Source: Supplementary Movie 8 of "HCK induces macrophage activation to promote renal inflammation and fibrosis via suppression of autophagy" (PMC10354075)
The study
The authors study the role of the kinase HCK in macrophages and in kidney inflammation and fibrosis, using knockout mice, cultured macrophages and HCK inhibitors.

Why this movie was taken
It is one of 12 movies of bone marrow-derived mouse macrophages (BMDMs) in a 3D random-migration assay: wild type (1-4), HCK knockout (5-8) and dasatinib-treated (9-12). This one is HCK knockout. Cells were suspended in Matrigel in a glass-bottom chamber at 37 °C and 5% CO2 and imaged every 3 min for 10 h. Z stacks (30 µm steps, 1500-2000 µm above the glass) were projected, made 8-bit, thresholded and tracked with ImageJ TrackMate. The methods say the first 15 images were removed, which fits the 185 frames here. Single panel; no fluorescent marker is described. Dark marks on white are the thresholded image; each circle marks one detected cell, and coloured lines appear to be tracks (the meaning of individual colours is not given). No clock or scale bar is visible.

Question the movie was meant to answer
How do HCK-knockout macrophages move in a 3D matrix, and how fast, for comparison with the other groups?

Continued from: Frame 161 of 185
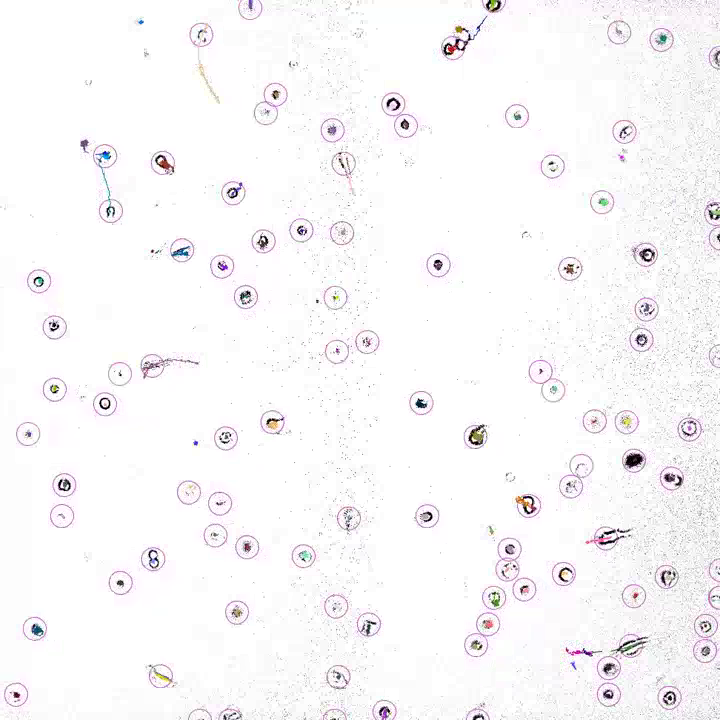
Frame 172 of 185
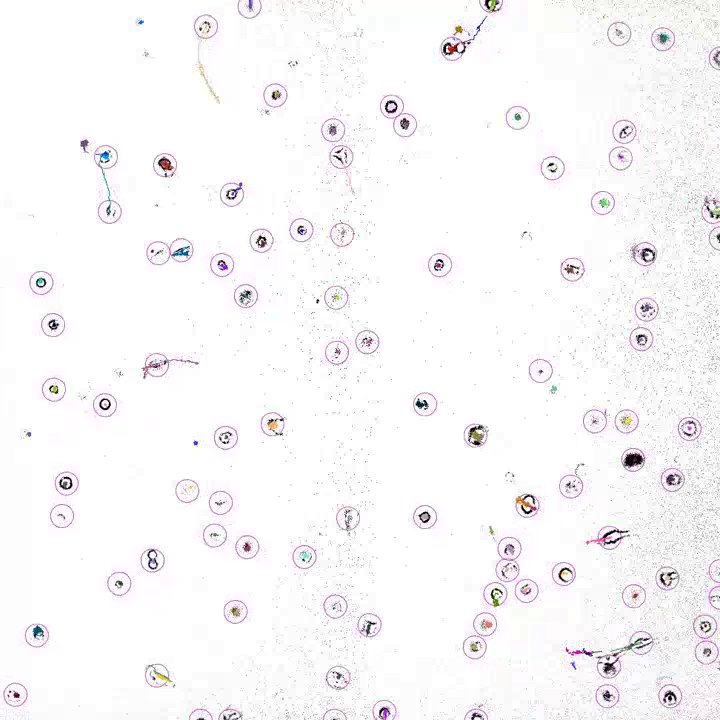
The lowest-right stretched shape grows longer still. Its forward end creeps on by roughly a body width, while from about 12 minutes into the interval a second outline appears behind it and trails the other way beside a round neighbour. That second outline fits a partner cell sliding out from under the first better than a held rear, though one cell with both ends gripping the gel remains possible. The spindle above it keeps its long front but advances only about a quarter of a body width, so extension there no longer becomes travel.

The upper-left mover gains about three-quarters of a body width and changes from oval to compact ring, again consistent with a completed pull-in. The far-left mover has stopped at its path's end, while the cell left of centre backs up slightly more. The macrophage nearer the midline advances a further half to two-thirds of a body width as its outline becomes three-pronged, perhaps with protrusions competing for direction.

The two-lobed lower-left cell is still joined after more than two hours, so normal cytokinesis is unlikely. Most other cells stay put.

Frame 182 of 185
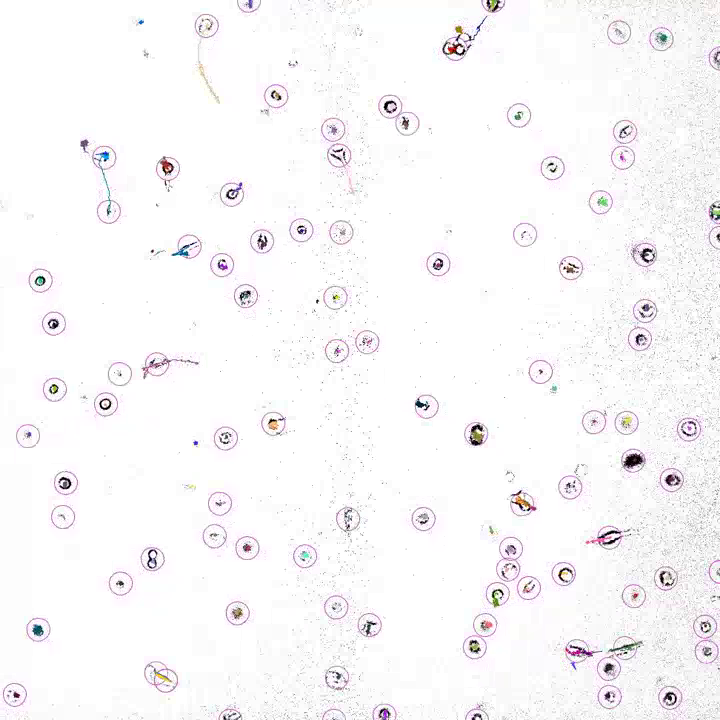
The lowest-right stretched shape now resolves into two. Its forward end backs up by roughly a body width, while the second outline behind it slides the opposite way, and by about 15 minutes the two are detected separately again. Two ends that each move as whole, elongated outlines, in opposite directions, fit two overlapping cells better than one macrophage held by its rear; loss of front grip would still explain the first cell's retreat.

New polarity appears elsewhere without HCK. Above the spindle, a round macrophage turns angular over the second half of the interval and grows a pointed extension, with only slight displacement. Left of centre, the elongated macrophage that had recoiled earlier advances about half a body width along its long axis, so protrusion and traction probably align there.

The upper-left mover has almost stopped after its pull-in, repeating its pause after retraction. The spindle barely moves, and the two-lobed lower-left cell stays joined. Most others hold position, so travel remains confined to a minority.

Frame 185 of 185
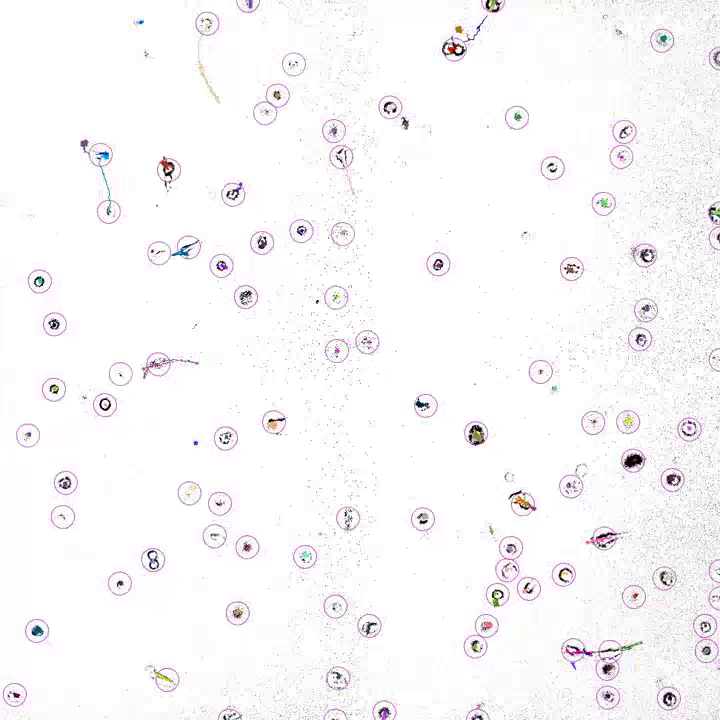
The HCK-knockout population ends as it began, mostly holding position, though a few cells still move in these last nine minutes. At lower right, the forward one of the two drawn-out outlines slides back toward the other by about a body width and loses much of its contrast. Actomyosin recoil after the front lost grip fits this speed; the other outline edges the opposite way only slightly. The spindle above also shortens at its front and slips back by about a third to half of a body width, so two stretched cells give up ground almost together.

The upper-left mover stays paused near the end of its path, as expected if whole tracks were drawn. The two-lobed lower-left cell remains joined after nearly three hours, arguing further against ordinary cytokinesis.

Without HCK, then, macrophages can still polarise, protrude and contract, but sustained travel is uncommon, intermittent and sometimes reversed. Weak coupling to the gel is a plausible cause; whether HCK loss reduced motility requires the wild-type movies.

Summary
HCK-knockout macrophages in Matrigel can still polarise, protrude and contract, but few turn this into sustained travel. Of the dozens detected, about nine in ten stay within a body width (the diameter of a compact cell) for as long as they can be followed. The upper-left macrophage ends about six body widths from its start, but not by steady progress: it steps outward until about 5.2 h, slides back nearly three body widths by about 6 h, then turns and retraces the path, with its fastest advance around 6.5 h (frames 104, 122, 139). The cell left of centre runs until about 6.3 h, then backs up along its path. Others start late: the far-left mover stirs at about 4.7 h and travels mainly between 5.5 and 8 h, and an upper cell near the midline makes most of its advance after 6 h. At lower right, a spindle creeps forward and slips back by turns, with a small net gain. The longer shape below it is probably two cells: two separate rings meet at about 2 h (frames 29, 43), then repeatedly part and overlap. Grip, gel opening and rear release probably limit each step, as expected for mesenchymal crawling, though adhesions, proteolysis and actomyosin are not visible here.

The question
This movie answers it partly. Without HCK, macrophages move rarely, slowly and in bouts, with no obvious shared direction. The upper-left mover averages roughly 0.7 body widths per hour in net displacement, with bursts near four; the far-left mover reaches about two during its run. Without a scale bar these cannot be given in µm/min. Projection hides depth movement, and split, merged or lost detections can distort tracked speed. Three of the wild-type movies (1-3), tracked the same way, look similar: about 4-9% of tracks exceed one body width, against about 10% here and 7% in another knockout movie (7), and the typical half-hour shifts overlap. One dasatinib movie (9) also falls in that range. So this single clip does not by itself show that HCK loss slows macrophages; that needs calibrated speeds pooled over all movies. Other work does report reduced mesenchymal, but not amoeboid, migration in Hck-deficient macrophages (PMC4594015).

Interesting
First, near the top centre, a macrophage leaves one neighbour and settles against another about two and a half body widths away (frames 104, 150, 161, 185). Local attraction or chance could explain this. The approach is fairly certain, the attraction is not. Test whether encounters exceed randomised tracks, and whether chemokine-receptor blockade reduces them.

Second, two long-distance movers reverse along their own outbound paths: the upper-left one by nearly three body widths before setting out again (frames 106, 122, 139), the one left of centre by about one and a half (frames 128 to 172). They may reuse a channel they opened, or lose front grip. The reversals are clear, the cause a guess. Image labelled matrix, inhibit proteases, and offer preformed channels.

Third, the lower-left macrophage becomes two-lobed around 6.3 h and stays joined to the end (frames 128, 150, 185). Delayed abscission, a persistent constriction or two touching cells are possible. Persistence is well supported, identity is not. Label nuclei and membranes, use finer z steps, and compare its frequency in wild type.

